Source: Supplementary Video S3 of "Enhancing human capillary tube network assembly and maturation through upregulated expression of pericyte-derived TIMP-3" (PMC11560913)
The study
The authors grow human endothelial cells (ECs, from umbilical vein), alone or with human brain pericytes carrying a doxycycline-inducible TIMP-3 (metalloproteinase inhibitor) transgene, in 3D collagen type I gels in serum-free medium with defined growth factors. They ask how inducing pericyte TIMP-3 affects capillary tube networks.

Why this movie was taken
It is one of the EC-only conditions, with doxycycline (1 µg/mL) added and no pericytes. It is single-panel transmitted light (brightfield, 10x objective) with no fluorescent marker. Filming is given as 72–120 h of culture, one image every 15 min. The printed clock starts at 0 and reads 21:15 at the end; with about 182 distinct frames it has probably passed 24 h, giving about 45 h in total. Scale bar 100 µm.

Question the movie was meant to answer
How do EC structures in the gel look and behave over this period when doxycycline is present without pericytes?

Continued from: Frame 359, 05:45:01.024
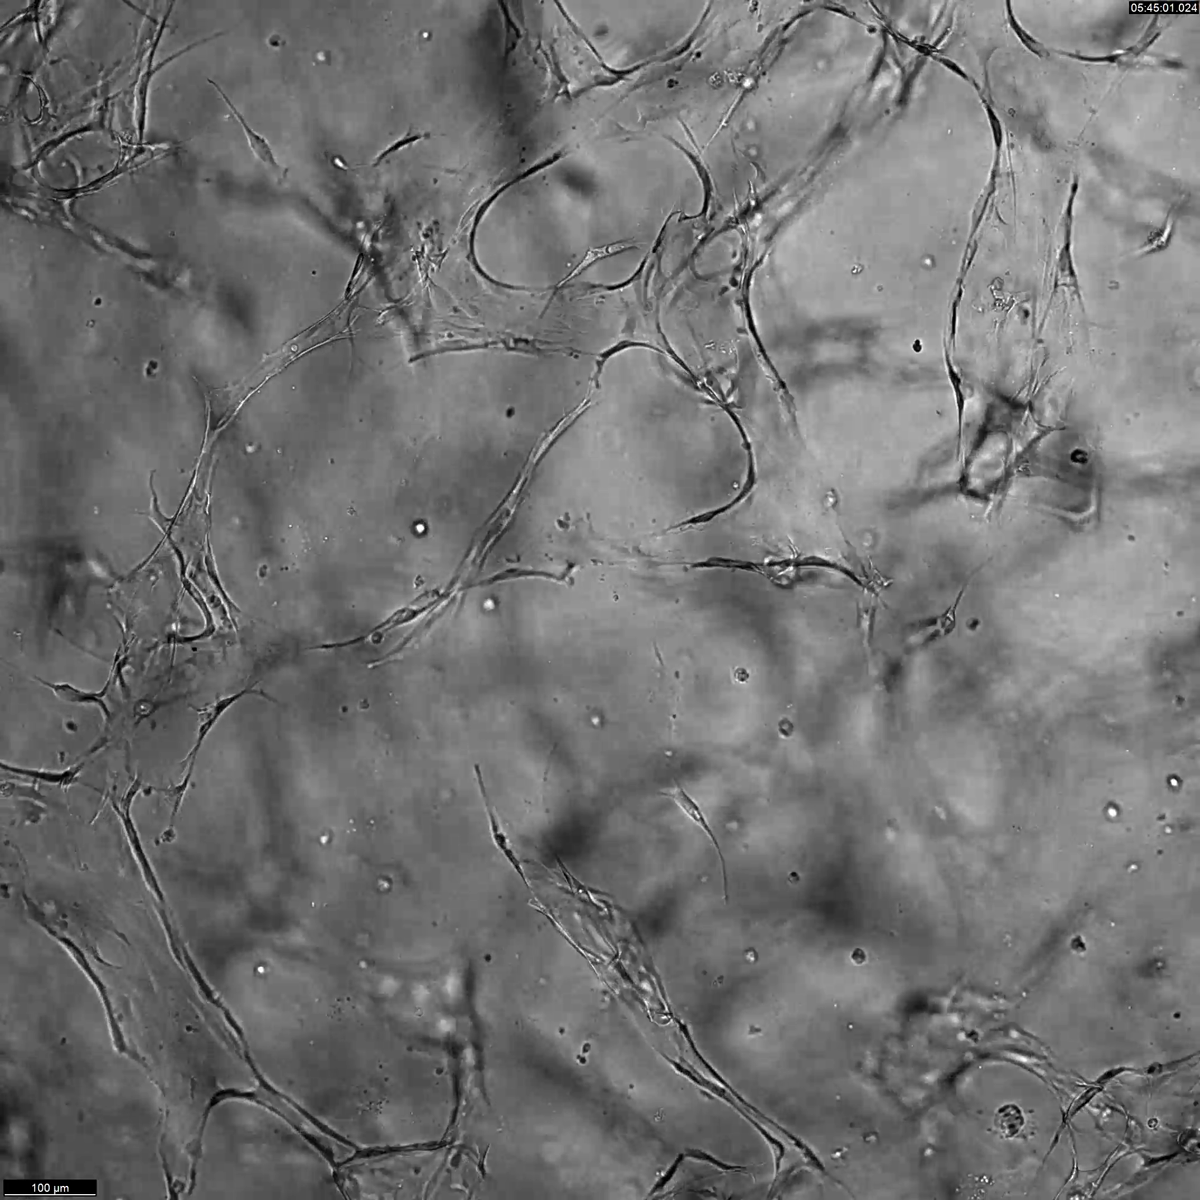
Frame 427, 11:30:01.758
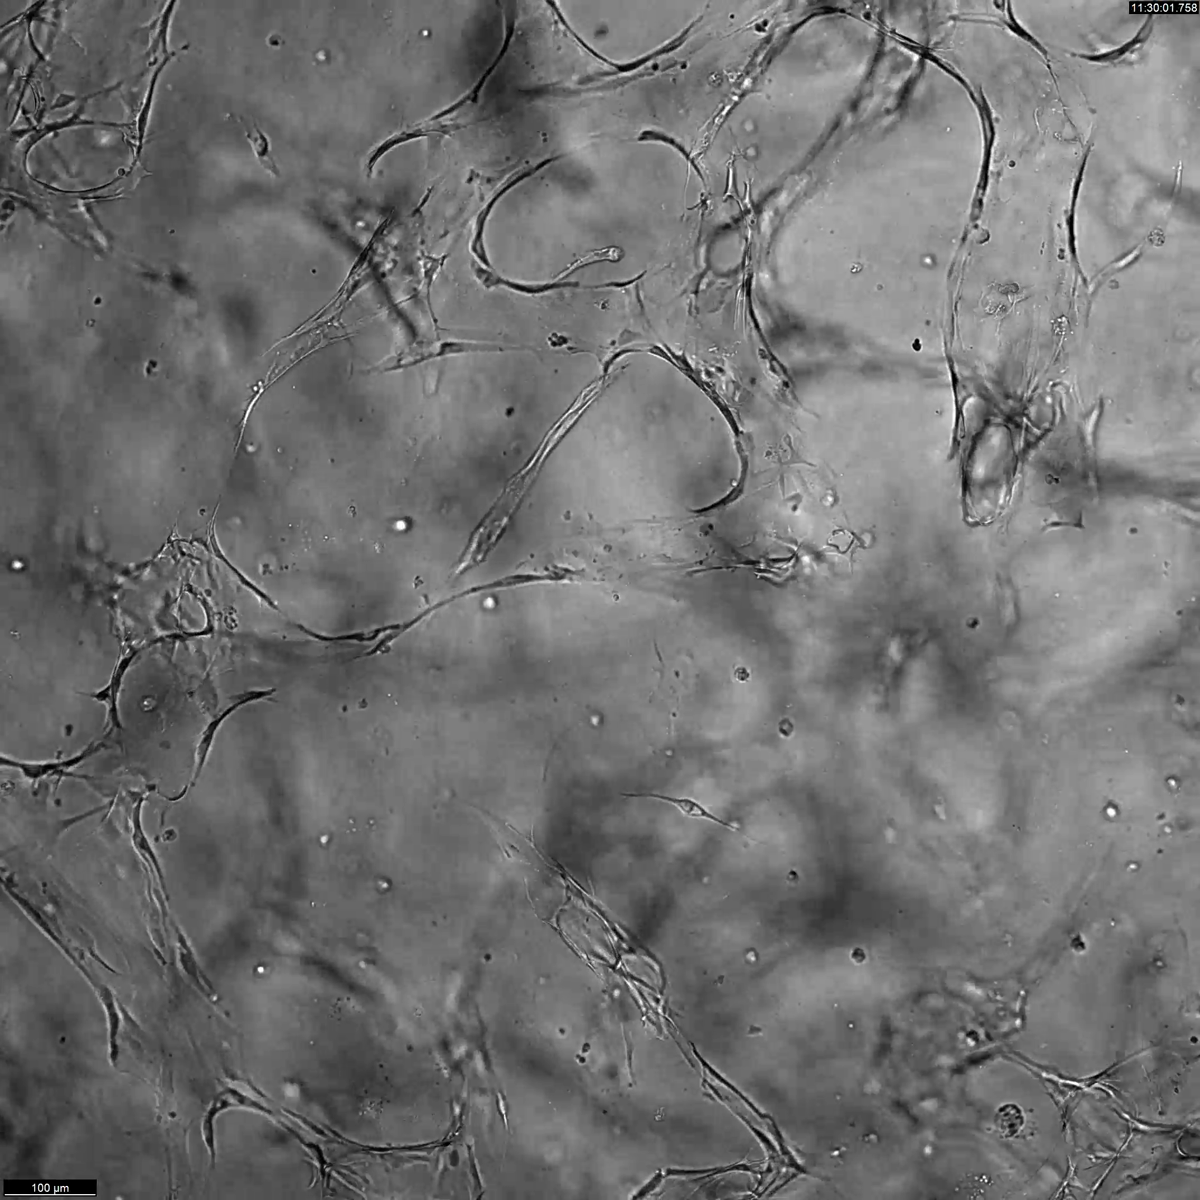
The ECs switch partners again, so last interval's anchor also proves temporary. Early on, the central tube's left limb links to the curved cell at lower left; later it leaves that partner and joins the upper-left column, itself now thinned to a thread. Late in the interval, the long diagonal strand lets go of the tube, leaving one nearly horizontal cord. The lower-left trunk also breaks late, and the central loop loses its right wall as the cell inside shortens into a club.

The detached rightward sprout fails to renew contact: its downward process withdraws, and its end breaks into bleb-like, granular pieces, consistent with a dying cell, although brightfield cannot confirm apoptosis.

On the far right, the wide structure's long left wall parts from about 31 to 33 h, opening a gap of roughly 45 µm, and then reseals along the same line, perhaps guided by the existing tunnel. ECs also reconnect the frayed opposite wall to the arch above, and a smooth oval roughly 60 by 120 µm sharpens below. It is a plausible lumen, though focus contributes. Actomyosin tension probably still outpaces stabilization here, and with no control its link to doxycycline remains untested.

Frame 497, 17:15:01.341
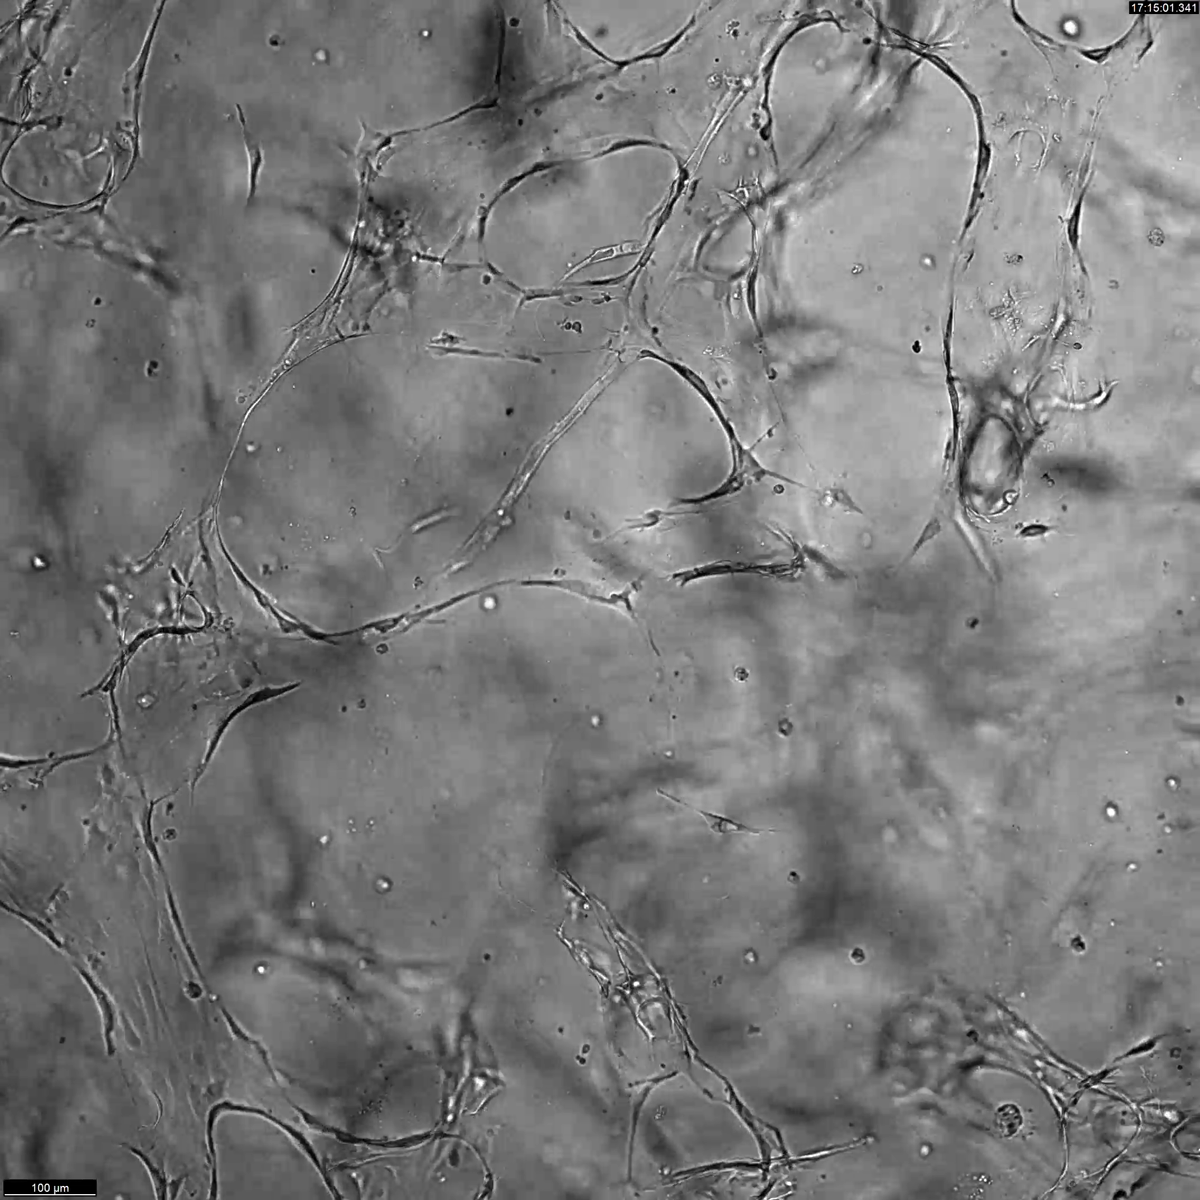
The ECs are rejoining much of what they had lost, making longer, smoother paths. The lower-left trunk reconnects around mid-interval and reaches the bottom arch. The upper-left column's thread thickens into a continuous curve with the central tube, and a blind strand from above joins that column. Late on, the central loop rebuilds its right wall, linked up and down to neighbouring strands, and the cell inside stretches back to meet it. Probably ECs spread along existing tunnels or each other, then tension smooths the joined walls.

Far right, the wide structure's left wall parts again at about 36-38 h, stays faint, and is continuous once more by about 41 h, so this wall repeatedly breaks and reforms. The oval keeps its size for nearly six hours, strengthening the lumen reading without proving it is sealed. A side-branch cell shortens, slides down the opposite wall and appears to link it to the oval.

Losses continue: a horizontal strand below the central loop detaches, and the lower diagonal tube's compartments become ragged. The detached sprout thickened and extended a process, so my dying-cell reading fits only part of it, at most. Late reconnection argues against progressive decline with doxycycline.

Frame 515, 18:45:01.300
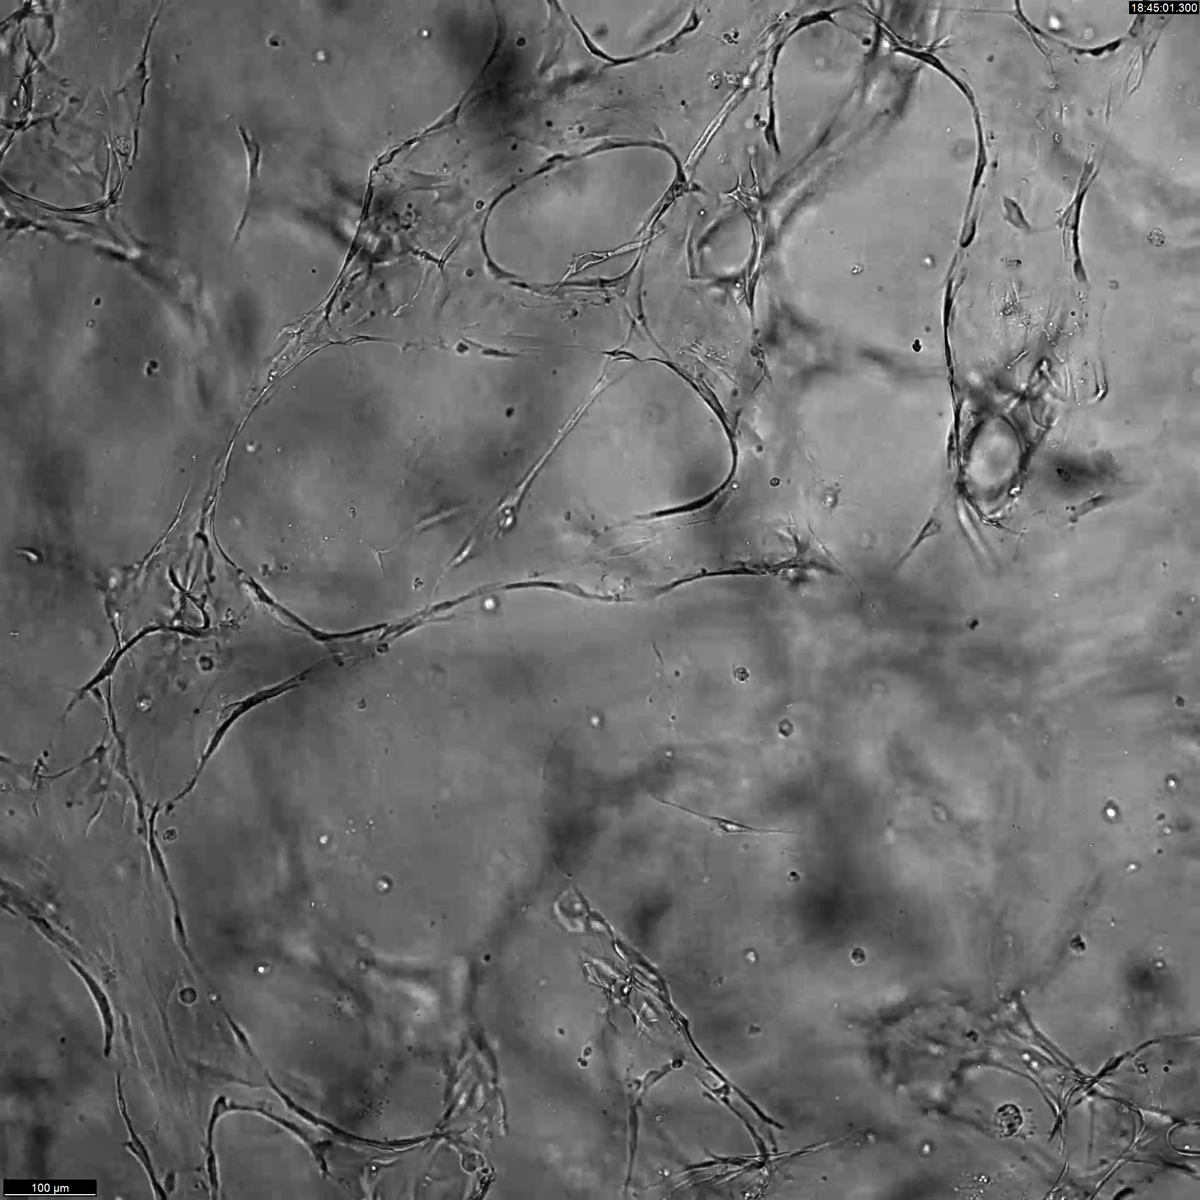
The ECs are extending their connected paths while tension smooths them, though some contacts need more than one attempt. The central tube touches the cord at its right after about half an hour, separates again, and by the end is almost rejoined as one long wavy strand. The curved cell at lower left lengthens at both ends, from about mid-interval reaching toward the tube above, and by the end it seems to bridge tube and trunk. The detached strand below the central loop also regains a thin thread-like link.

The arch below that loop loses its spiky corner and rightward process and becomes a clean curve, as expected if weakly attached protrusions release and wall tension rounds it.

Far right, the oval keeps its outline: its main chamber stays about 80-85 µm long, and a dark partition still separates it from a smaller lower lobe. It remains a plausible lumen, perhaps with two compartments. The wide structure's opposite wall loses its upper thread, and the lower diagonal tube's side wall crumples. Doxycycline-exposed ECs still recruit and join neighbours, without uniform stabilization.

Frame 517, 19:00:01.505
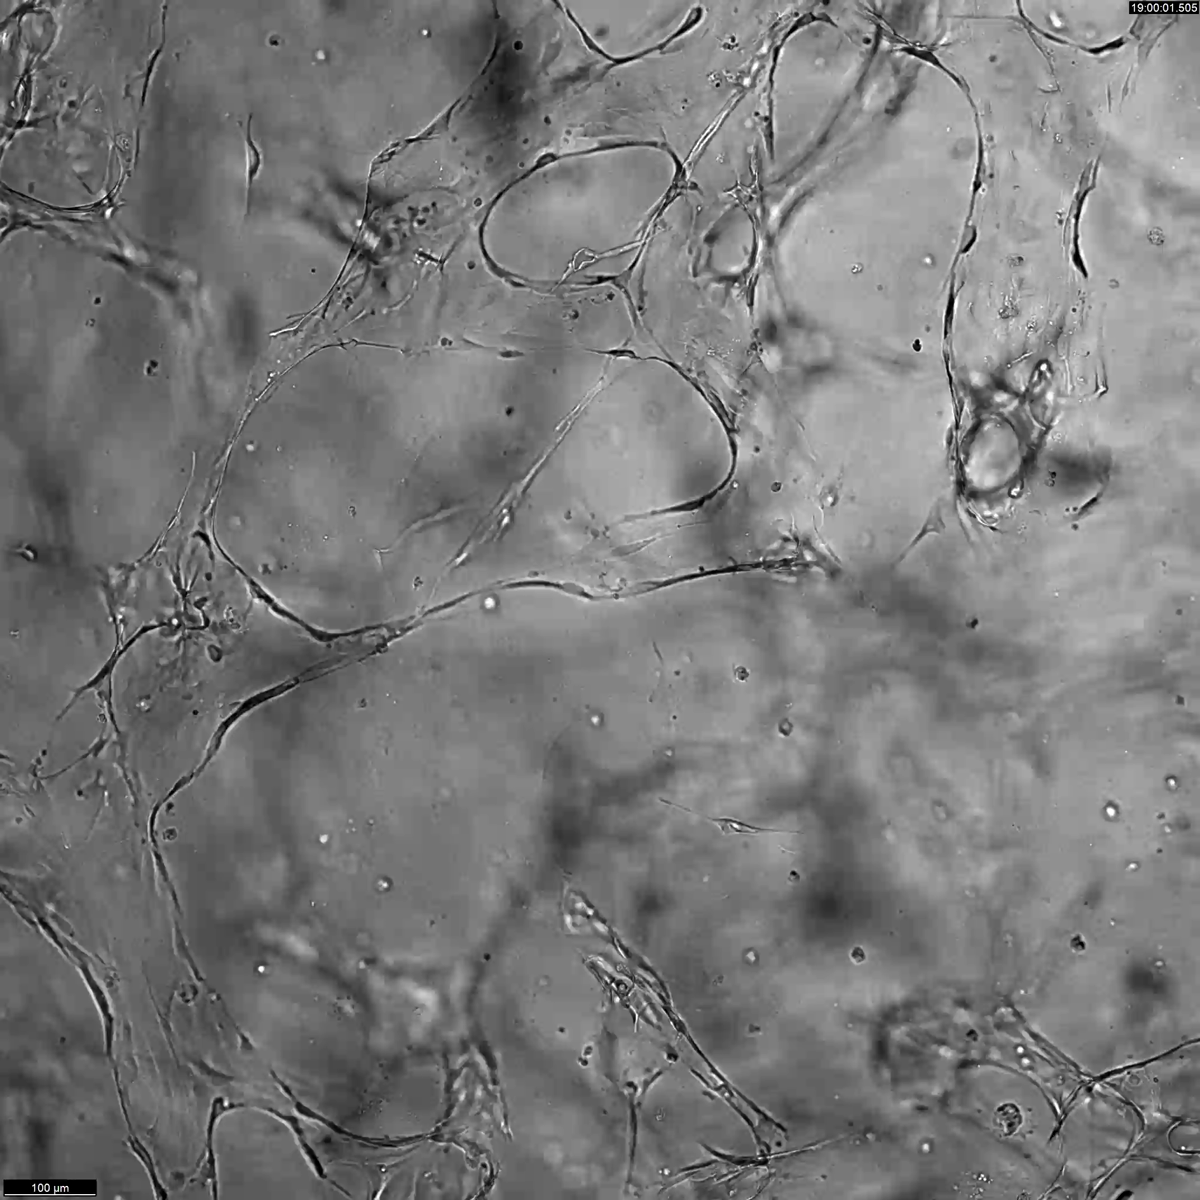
The ECs are turning tentative contacts into smooth, continuous paths within 15 minutes. The curved cell at lower left now flows into the lower trunk in one bend, supporting the bridge I suspected. The trunk's older upper arm looks fainter beside this junction, so tension may be shifting to the new route, though focus could contribute. Farther down at the left edge, two strand ends now run together, closing a small gap, and the central tube's right cord looks continuous through its former weak spot. Probably the cells spread over one another and actomyosin tension then straightens the joined strand; neither junctions nor a shared lumen can be seen.

At far right, the small EC beside the wide structure's opposite wall is gone from view; it may have joined that wall or left focus. The oval barely changes, but fine processes beneath it shorten. An isolated EC at upper left contracts around its cell body. Late in filming, doxycycline-exposed ECs are still joining.

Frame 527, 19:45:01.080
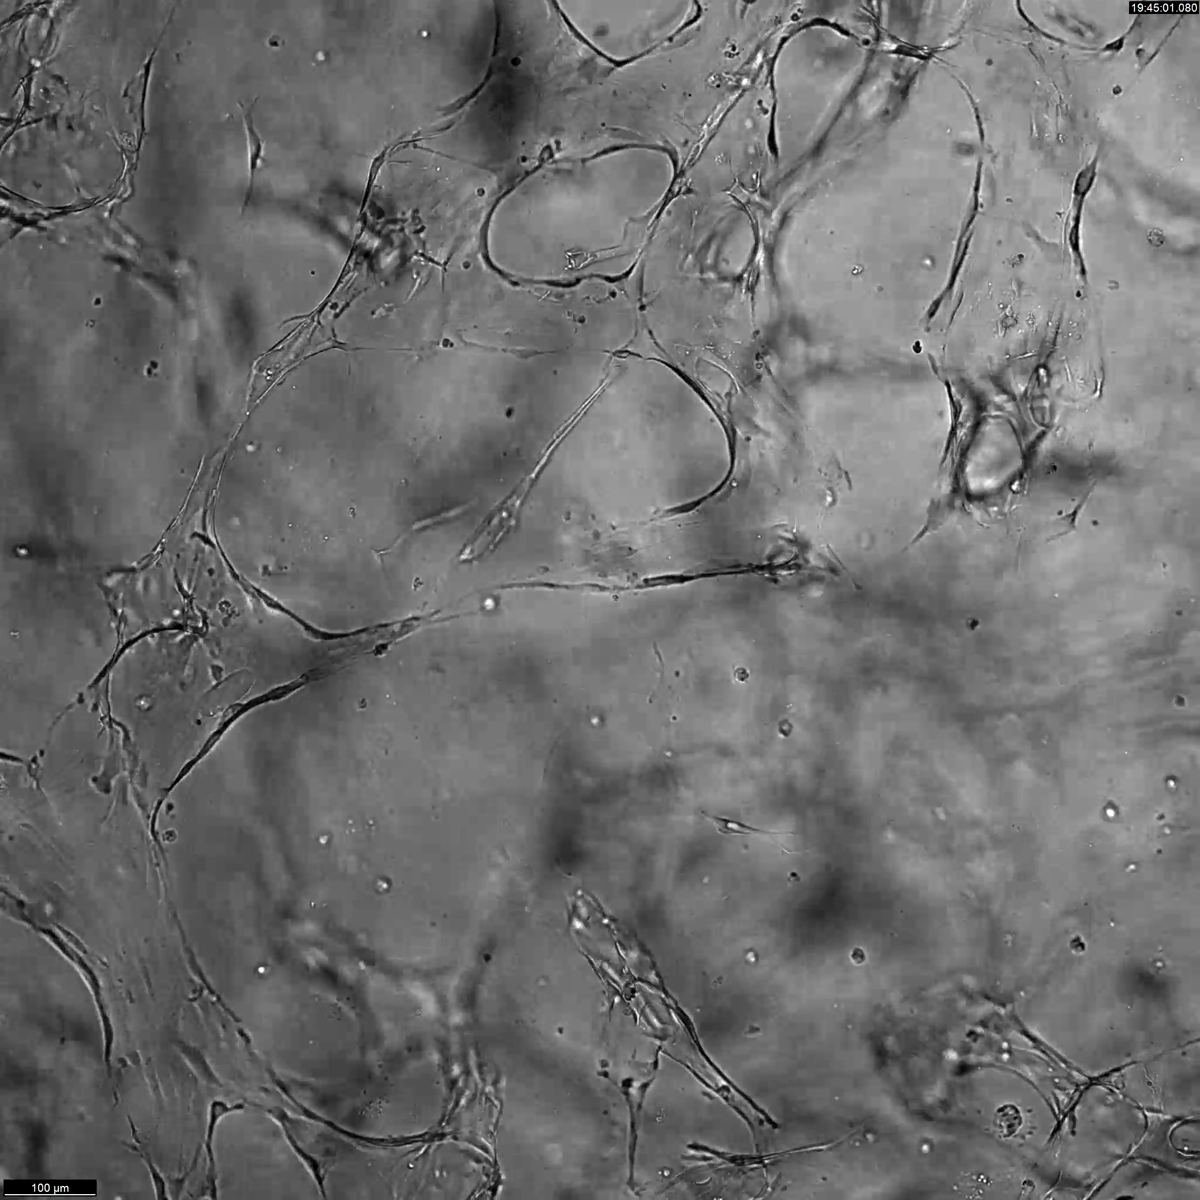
The ECs again lose the wide structure's long left wall, a path that keeps breaking and reforming. About midway, a thin process briefly spans to the opposite wall; in the last 15 minutes this bridge fades and the left wall parts just above the oval, leaving a roughly 50 µm gap and a blunt upper end. The wall fails where it had failed before and had already thinned, suggesting actomyosin tension exceeded a persistently weak contact, though the bridge need not have caused it. The oval survives, so it does not depend on this wall for its shape.

The central tube's right cord straightens while its former weak spot thins to a faint thread, so the continuity I described was fragile. The left-edge strands I saw joining also separate again.

Elsewhere, a blind strand beside the upper-left column reaches it, and the lower diagonal tube's upper compartments open behind smoother walls, possibly a lumen. An isolated EC loses its long tail and shortens. Joining and breaking thus remain concurrent.

